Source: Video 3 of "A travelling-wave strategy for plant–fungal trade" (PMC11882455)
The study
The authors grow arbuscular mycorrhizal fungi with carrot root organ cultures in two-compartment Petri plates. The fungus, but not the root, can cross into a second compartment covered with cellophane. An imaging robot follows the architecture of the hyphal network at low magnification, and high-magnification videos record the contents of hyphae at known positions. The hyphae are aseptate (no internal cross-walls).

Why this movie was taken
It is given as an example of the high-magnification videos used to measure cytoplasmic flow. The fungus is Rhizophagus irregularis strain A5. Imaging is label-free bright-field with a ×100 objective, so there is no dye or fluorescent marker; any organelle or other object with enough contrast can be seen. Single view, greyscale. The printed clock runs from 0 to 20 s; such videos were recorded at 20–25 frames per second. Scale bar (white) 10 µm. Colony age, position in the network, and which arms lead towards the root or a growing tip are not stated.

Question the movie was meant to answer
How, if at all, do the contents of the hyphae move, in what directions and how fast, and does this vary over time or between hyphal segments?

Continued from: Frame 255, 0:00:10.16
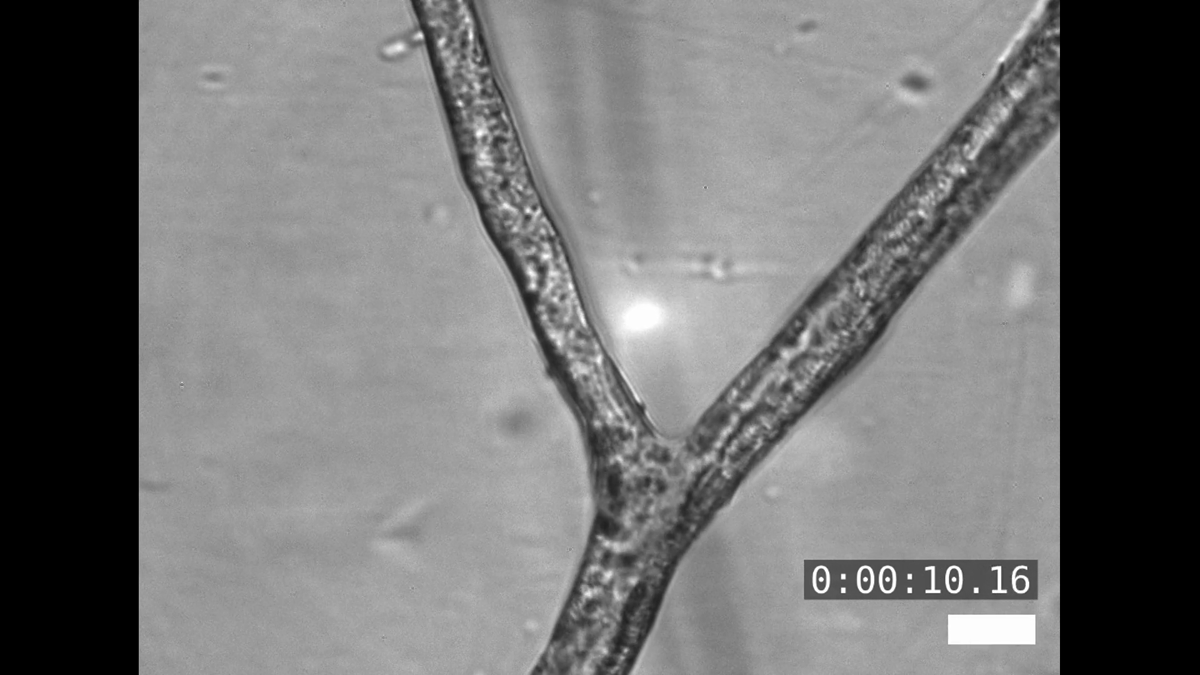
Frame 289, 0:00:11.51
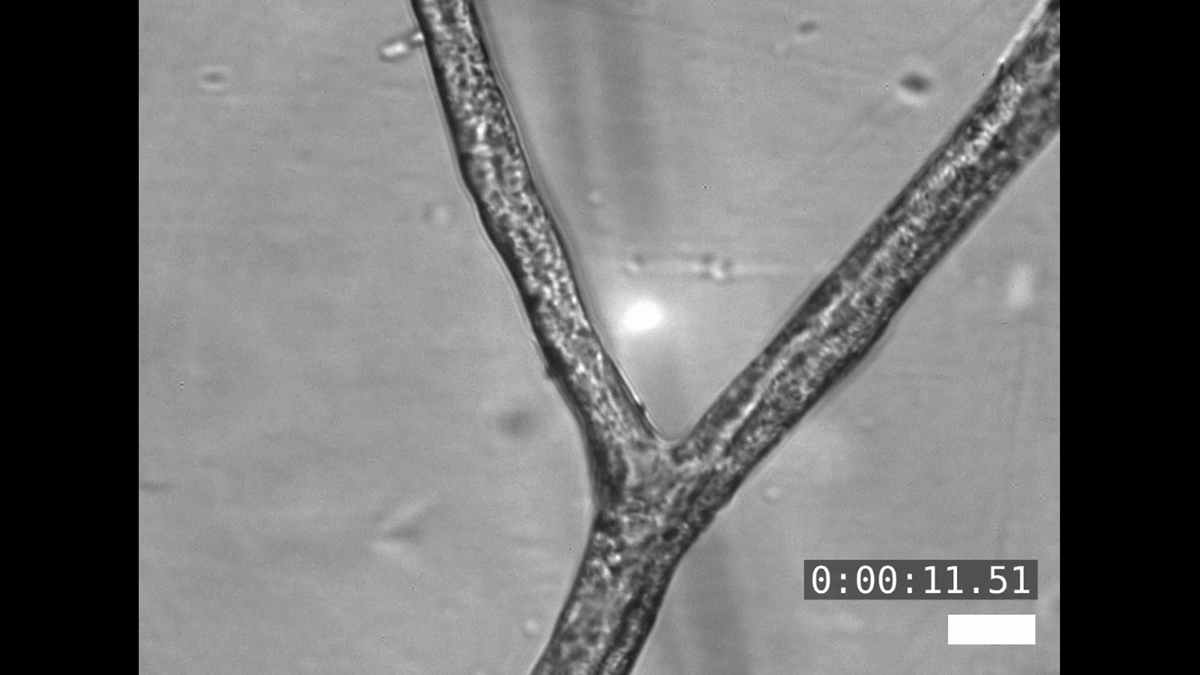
The fungus divides one delivery from the left arm between two routes. A rounded dark body about 2 µm across, part of the batch that entered the junction, creeps along the inner fork for roughly 3 µm in 1.35 s, reaches the right arm's mouth and flattens there, as a soft organelle or vacuole might in shear. At about 2 µm/s it is in the slow layer from which earlier bodies accelerated outward, so the left arm probably supplied at least some of them. Smaller granules from the batch instead settle 2–4 µm toward the lower arm.

Those granules cannot go far, because the lower arm now rises against them across nearly its whole width, at roughly 3–5 µm/s. The delivery probably therefore ends up mostly in the right arm. Behind it, the left arm's base flows back outward until the next pulse, while that pulse is already coming down the arm at about 8–11 µm/s. Position across the tube probably helps set each particle's exit. Dark material along the left wall persists, supporting an anchored layer.

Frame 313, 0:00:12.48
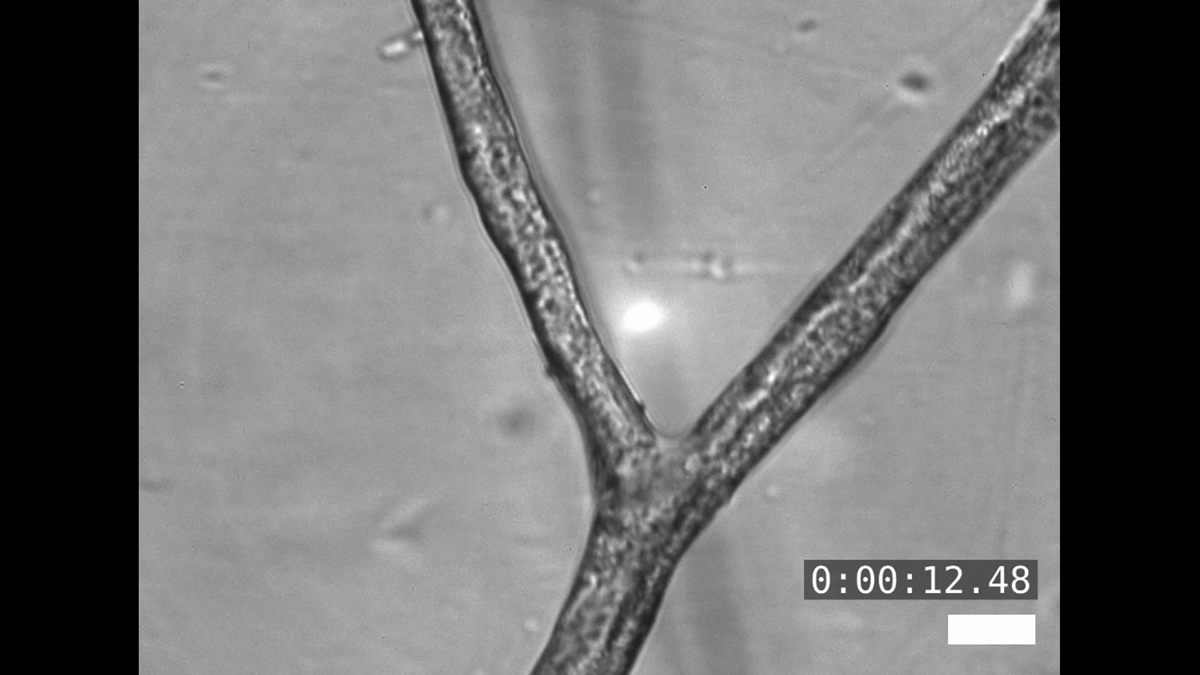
The fungus holds a smooth domain in the junction's centre while opposing streams pass around it. The granule-poor region left by the last delivery spreads to roughly 5–6 µm and stays for most of the second. A vacuole lodged where the arms meet would look like this, though granule-poor cytoplasm where streams stall remains possible. The rounded body that had flattened at the right arm's mouth is no longer distinct, so its onward path is lost.

On one side, pulses from the left arm reach its base again, passing through a main stream that leaves the junction at 5 µm/s. The rounded bodies of about 1 µm seen up that arm could belong to either stream. On the other side, most of the lower arm rises at about 3–5 µm/s, with its outer strand at 5–6 µm/s skirting the smooth centre into the right arm. The right arm carries all its lanes outward at 6–6.5 µm/s, including a short refractile streak near the inner wall.

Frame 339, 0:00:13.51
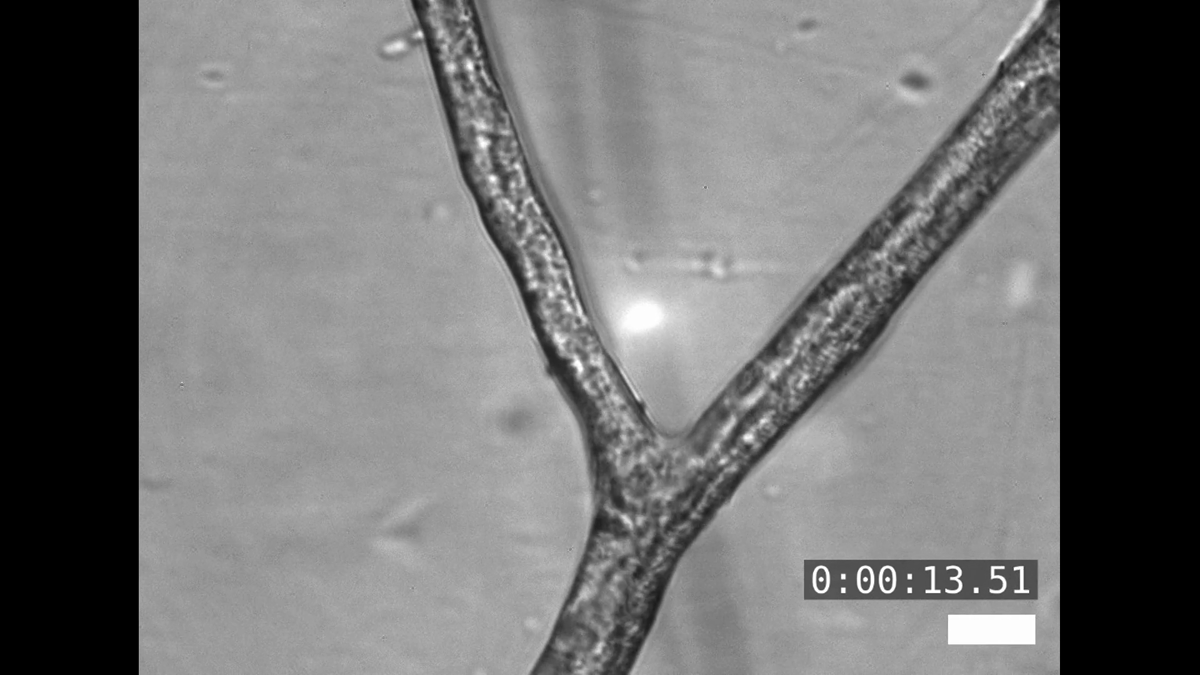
The fungus now moves the whole lower arm's contents toward the junction, so two-way traffic there has ended, while the left arm still sends in one more batch. The lower arm's outer strand rises at about 6 µm/s and its centre and left flank at 4–5.5 µm/s. From about 12.8 s, dark bodies of roughly 1 µm from the left arm's base fill the left side of the junction, and the smooth domain shrinks toward the right arm's mouth behind a curved refractile rim. The rim favours a soft, vacuole-like compartment being displaced, although granules crossing above or below it would look similar.

The left arm remains two-way: near its base, granules mostly enter the junction, while farther up most still leave at 5 µm/s. The right arm takes the combined supply outward at about 6.5 µm/s in all its lanes away from the fork, so neither side is clearly the faster. An oval body about 2–3 µm long becomes recognisable along its inner wall.

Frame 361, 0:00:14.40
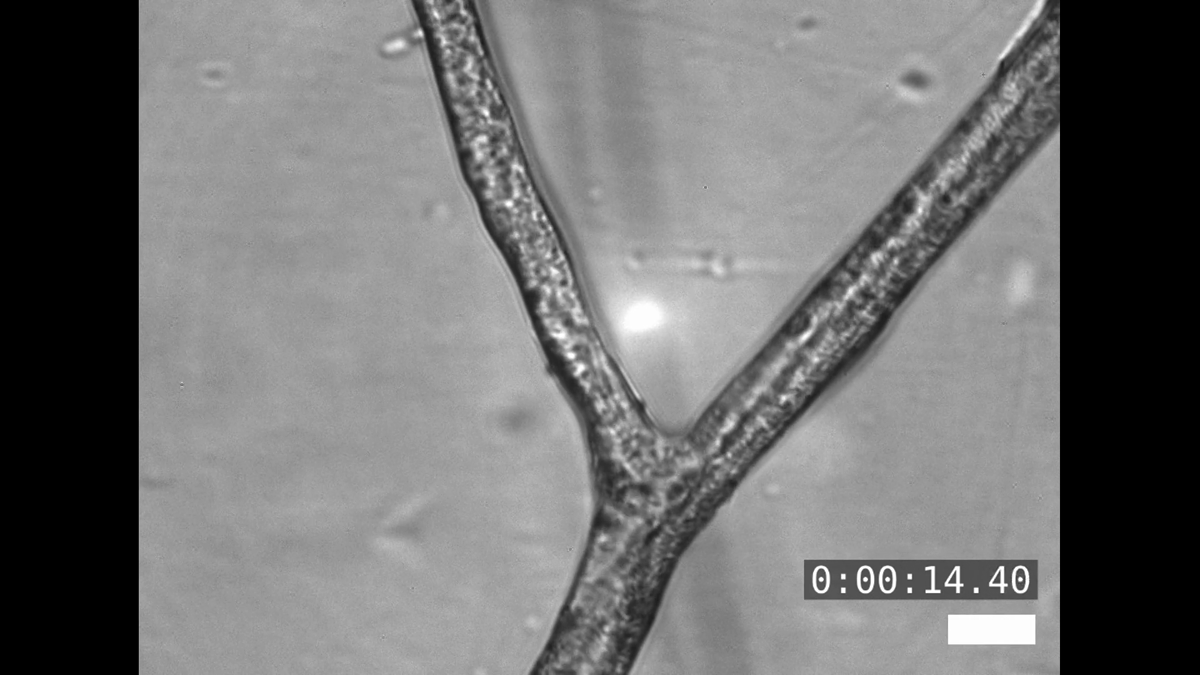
The fungus steers its latest left-arm delivery across the inner fork, because the lower arm is now rising through its full width at 4–6.5 µm/s. Dark bodies of about 1 µm drift roughly 2–4 µm toward the right arm's mouth by about 14.1 s, filling most of the smooth remnant. They then give way to finer granules behind a curved front, which stops at the lower–right strand. The two supplies therefore turn side by side into the right arm with little mixing; a vacuolar membrane or simply shear could hold the boundary.

The left arm's inward pulses weaken as they near the junction, while its main stream keeps leaving at 5 µm/s. The right arm begins to speed up: its lanes reach about 7–7.5 µm/s, and an oval body by the inner wall probably travels 8–9 µm outward, at close to 10 µm/s. A pressure change drawing more cytoplasm from the lower arm would explain both trends.

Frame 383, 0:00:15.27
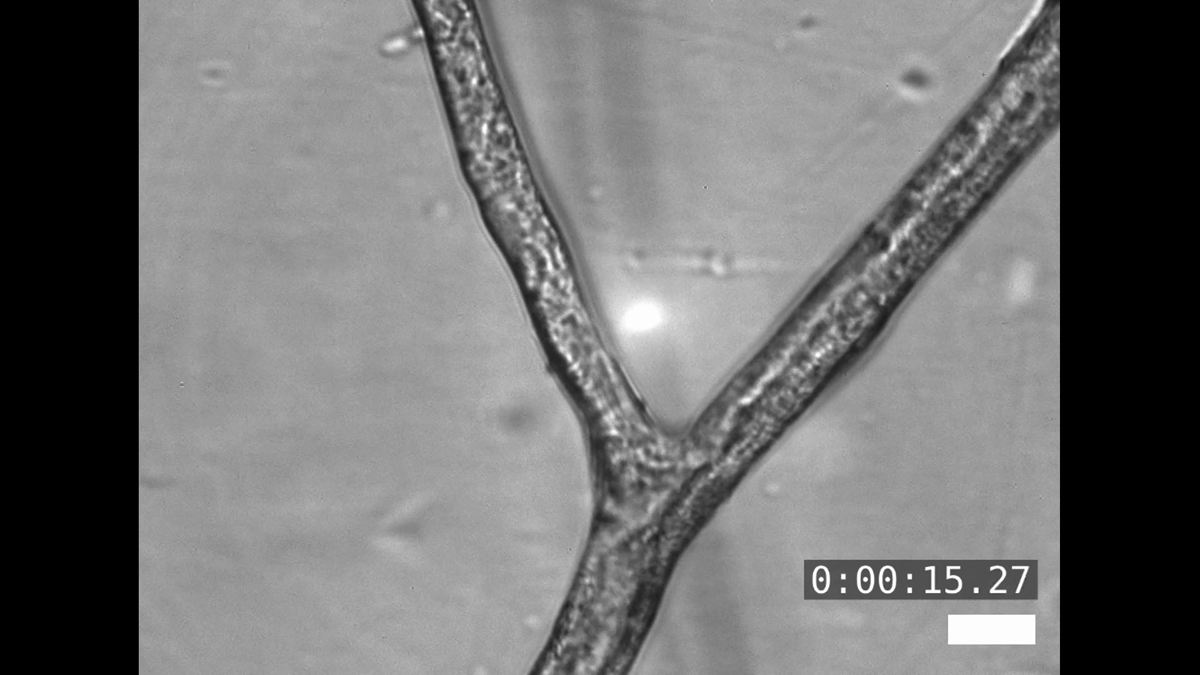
The fungus speeds up the right arm's inner lane as the left arm's supply dies away. A dark body with a hooked refractile edge moves about 13 µm away from the junction in 0.87 s, roughly 15 µm/s, while the arm's middle and outer lanes run at only about 7.5 µm/s. Lanes that had nearly equal speeds now shear past one another. Behind the body, a smooth strip lengthens along the wall, bordered by a thin refractile line. It is probably an elongated vacuole following organelle-rich cytoplasm, its bending edge favouring a soft membrane. Bulk flow carrying both is plausible, though motors cannot be excluded.

At the junction, the curved front straightens into an oblique boundary reaching from the left wall toward the right arm's mouth. Granules above it slow, and those at the left arm's base mostly start moving outward into that arm. Below it, the lower arm rises at about 7 µm/s and feeds the right arm through the strand.

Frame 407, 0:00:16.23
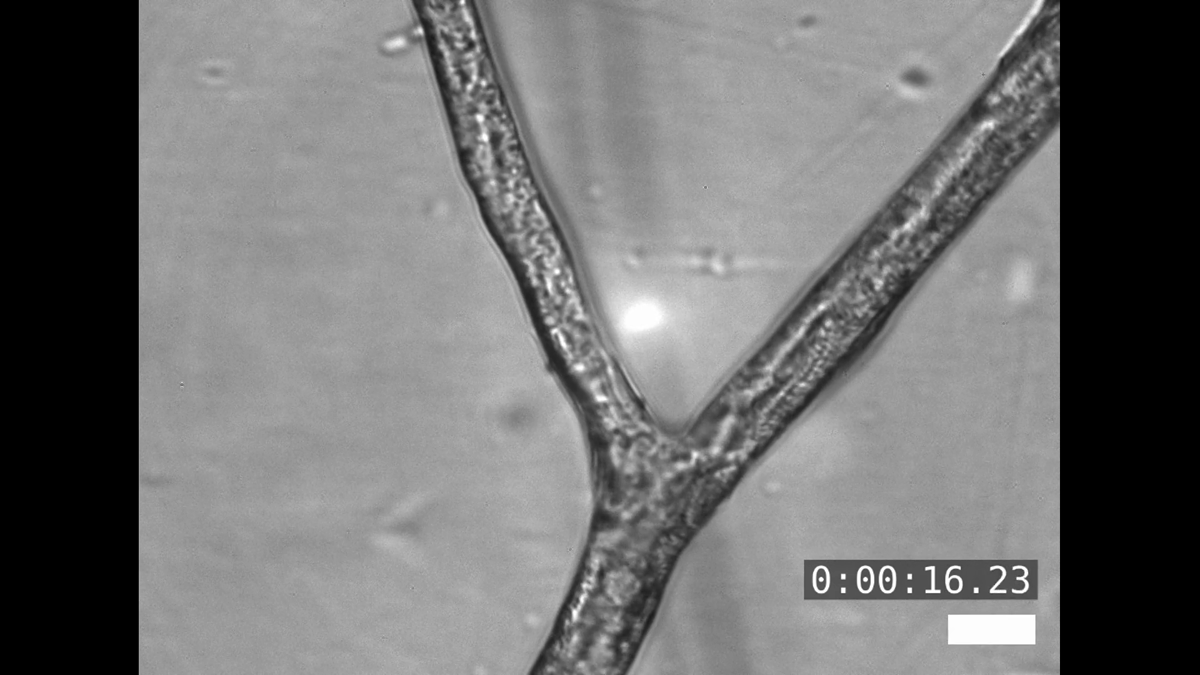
The fungus has now ended two-way traffic in the left arm as well, so the lower arm supplies both others. Material at the left arm's base and in the upper junction moves out into that arm, whose main stream stays at about 5 µm/s, and fast inward pulses are absent. The lower arm rises across its full width at about 7–8 µm/s. The right arm's inner lane reaches roughly 18–20 µm/s, more than twice the 8–9 µm/s of its outer lane. Because the left arm's speed is unchanged, the extra flow goes mainly to the right arm.

The dark body followed before moves another 2–3 µm outward in about 0.16 s before it can no longer be distinguished. Granules and small rounded bodies then replace much of the smooth strip, and a new smooth band with a refractile edge appears closer to the fork, in keeping with vacuoles and organelle-rich cytoplasm sharing one stream. A refractile boundary crosses the right arm's mouth without stopping the strand's flow, probably a vacuolar membrane being carried through.

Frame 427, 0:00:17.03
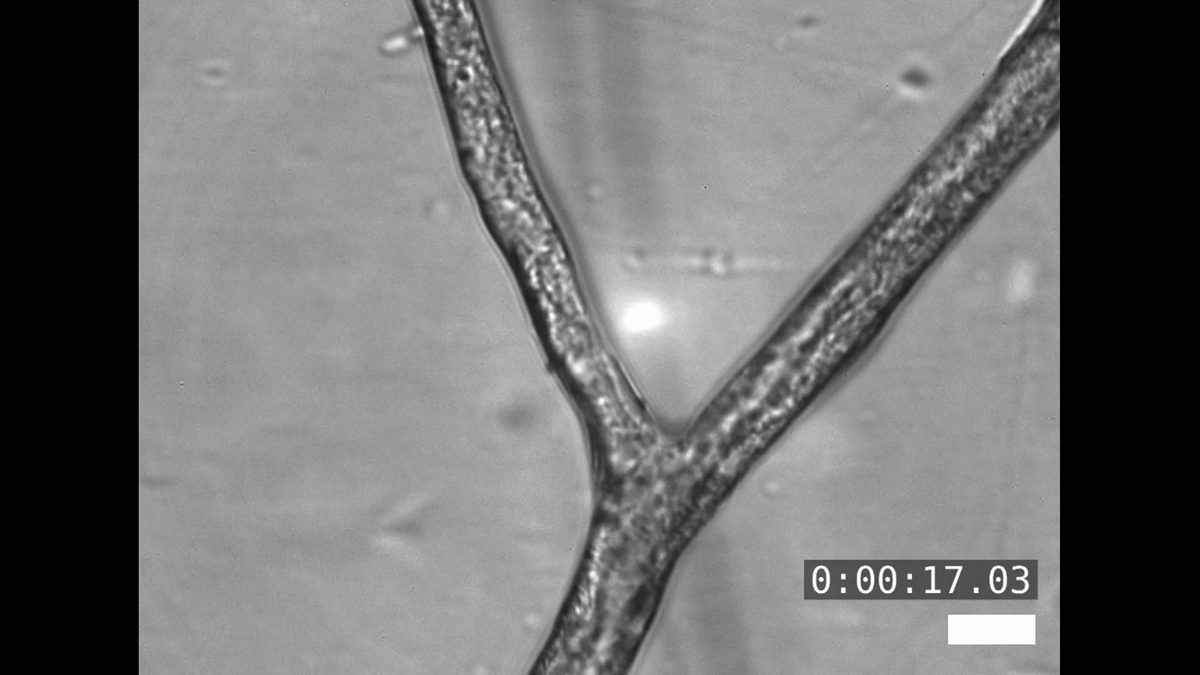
The fungus carries the boundary at the right arm's mouth away with the flow. The refractile edge remains at 16.35 s but has given way by about 16.6 s, as contents keep passing from the lower arm into the right arm at about 7–10 µm/s. A passing vacuolar membrane explains this better than a lasting barrier. On its inner side an elongated, refractile-rimmed body, probably a soft vacuole, moves several micrometres outward within half a second, at around 10 µm/s. Dark, bead-like bodies then fill the inner lane, where traffic farther out still runs at about 18 µm/s.

The lower arm's contents all rise toward the junction at about 7 µm/s, and the rounded outline seen there loses its shape by 16.35 s, as a soft body in that stream might. The left arm continues to carry material outward at 5 µm/s. Dark material on the left wall barely moves while everything beside it streams past, favouring anchoring there.

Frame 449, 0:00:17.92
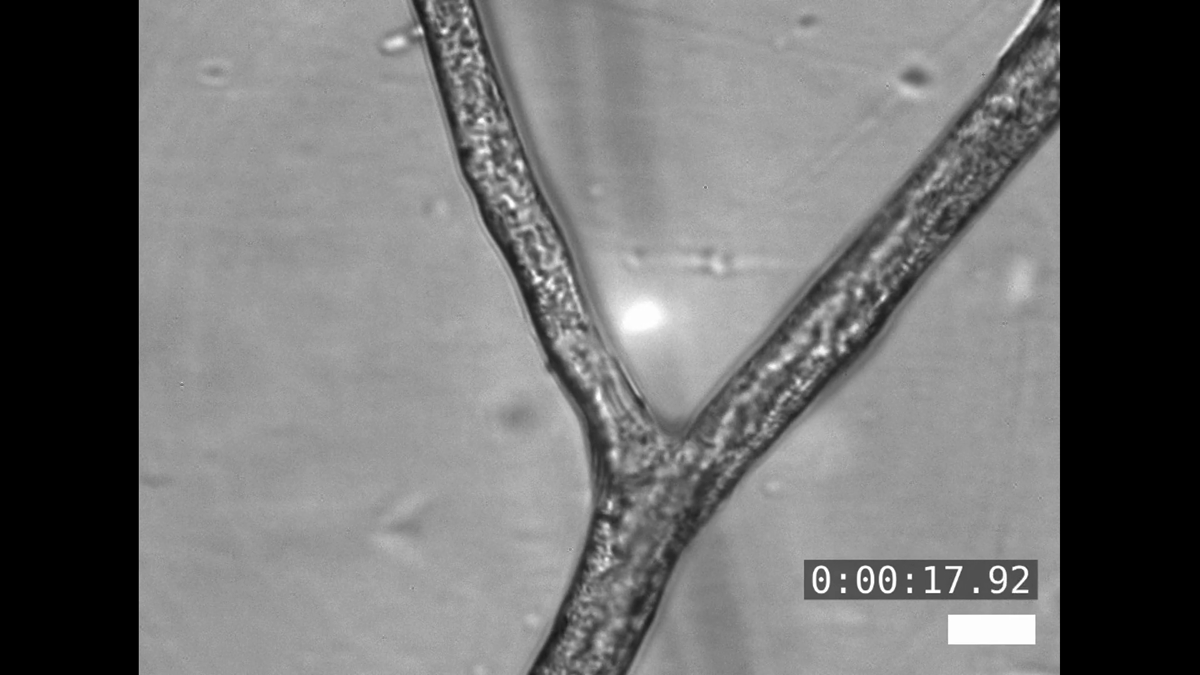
The fungus keeps one-way flow from the lower arm into both others, with strong shear across the right arm. There the inner lane, carrying coarse dark bodies about 1 µm across among paler, perhaps vacuolar, patches, moves outward at about 18 µm/s. The middle and outer lanes, with finer material, move the same way at about 12 µm/s or a little more, so the whole arm has sped up. The border between lanes persists while granules on both sides are replaced, so mixing across it is probably low.

In the lower arm, a strip of bright granules along the wall below the left arm becomes distinct by 17.48 s, while the centre grows smoother. Strip, centre and outer strand all rise toward the junction at about 7–8 µm/s, so the strip comes from the lower arm, not from the left arm. The smoother centre is probably a vacuolar domain carried between granular flanks. The left arm's contents continue outward at 5 µm/s.

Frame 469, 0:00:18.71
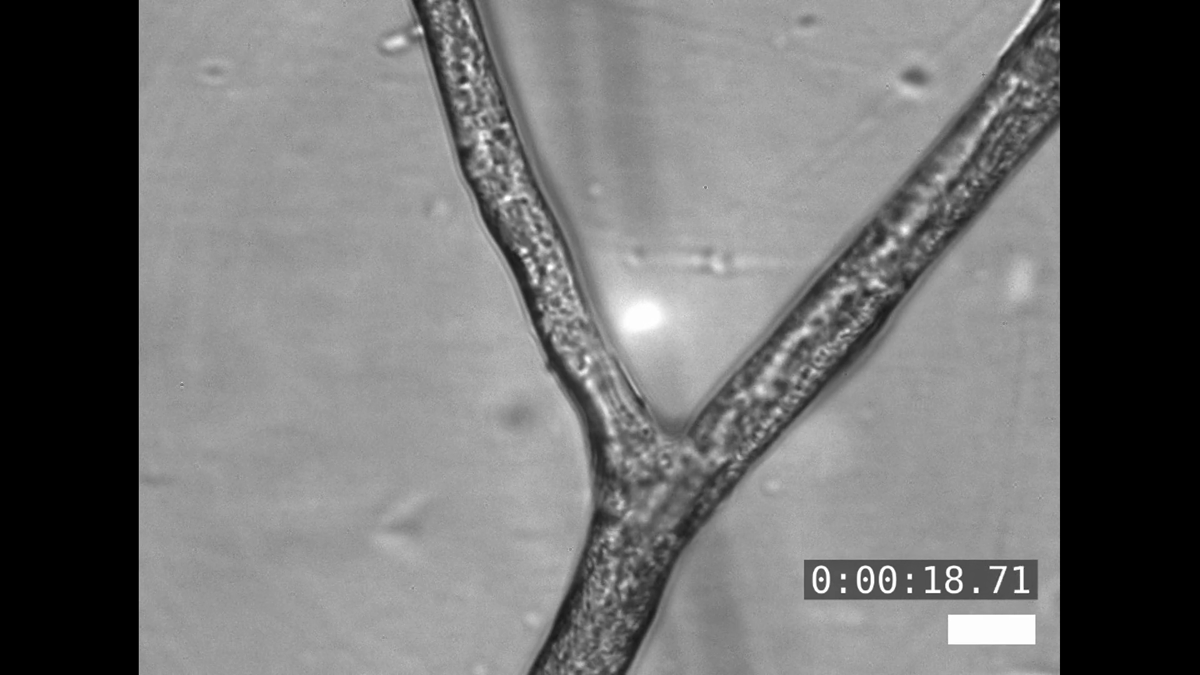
The fungus accelerates the lower arm and refills it from below with granular cytoplasm. The bright side strip stays recognisable until about 18.3 s, then breaks up, and by 18.71 s fine granules span nearly the whole width. They come up the arm toward the junction, at about 11–12 µm/s in the centre and left flank, against 7–8 µm/s a second earlier. The smooth domain was therefore pushed through ahead of a fresh granular plug.

Downstream, a narrow smooth band lies obliquely across the junction from about 18.3 s, between the granules leaving into the left arm and the strand entering the right arm. It is probably the same smooth material, an elongated vacuole or granule-poor cytoplasm. The right arm runs at about 13–18 µm/s, fastest on the inner side, while the left arm stays at 5 µm/s. Fine lengthwise streaks at the inner side of the left arm's base stay in place while nearby granules are replaced, so they belong to the wall or anchored cortical material.

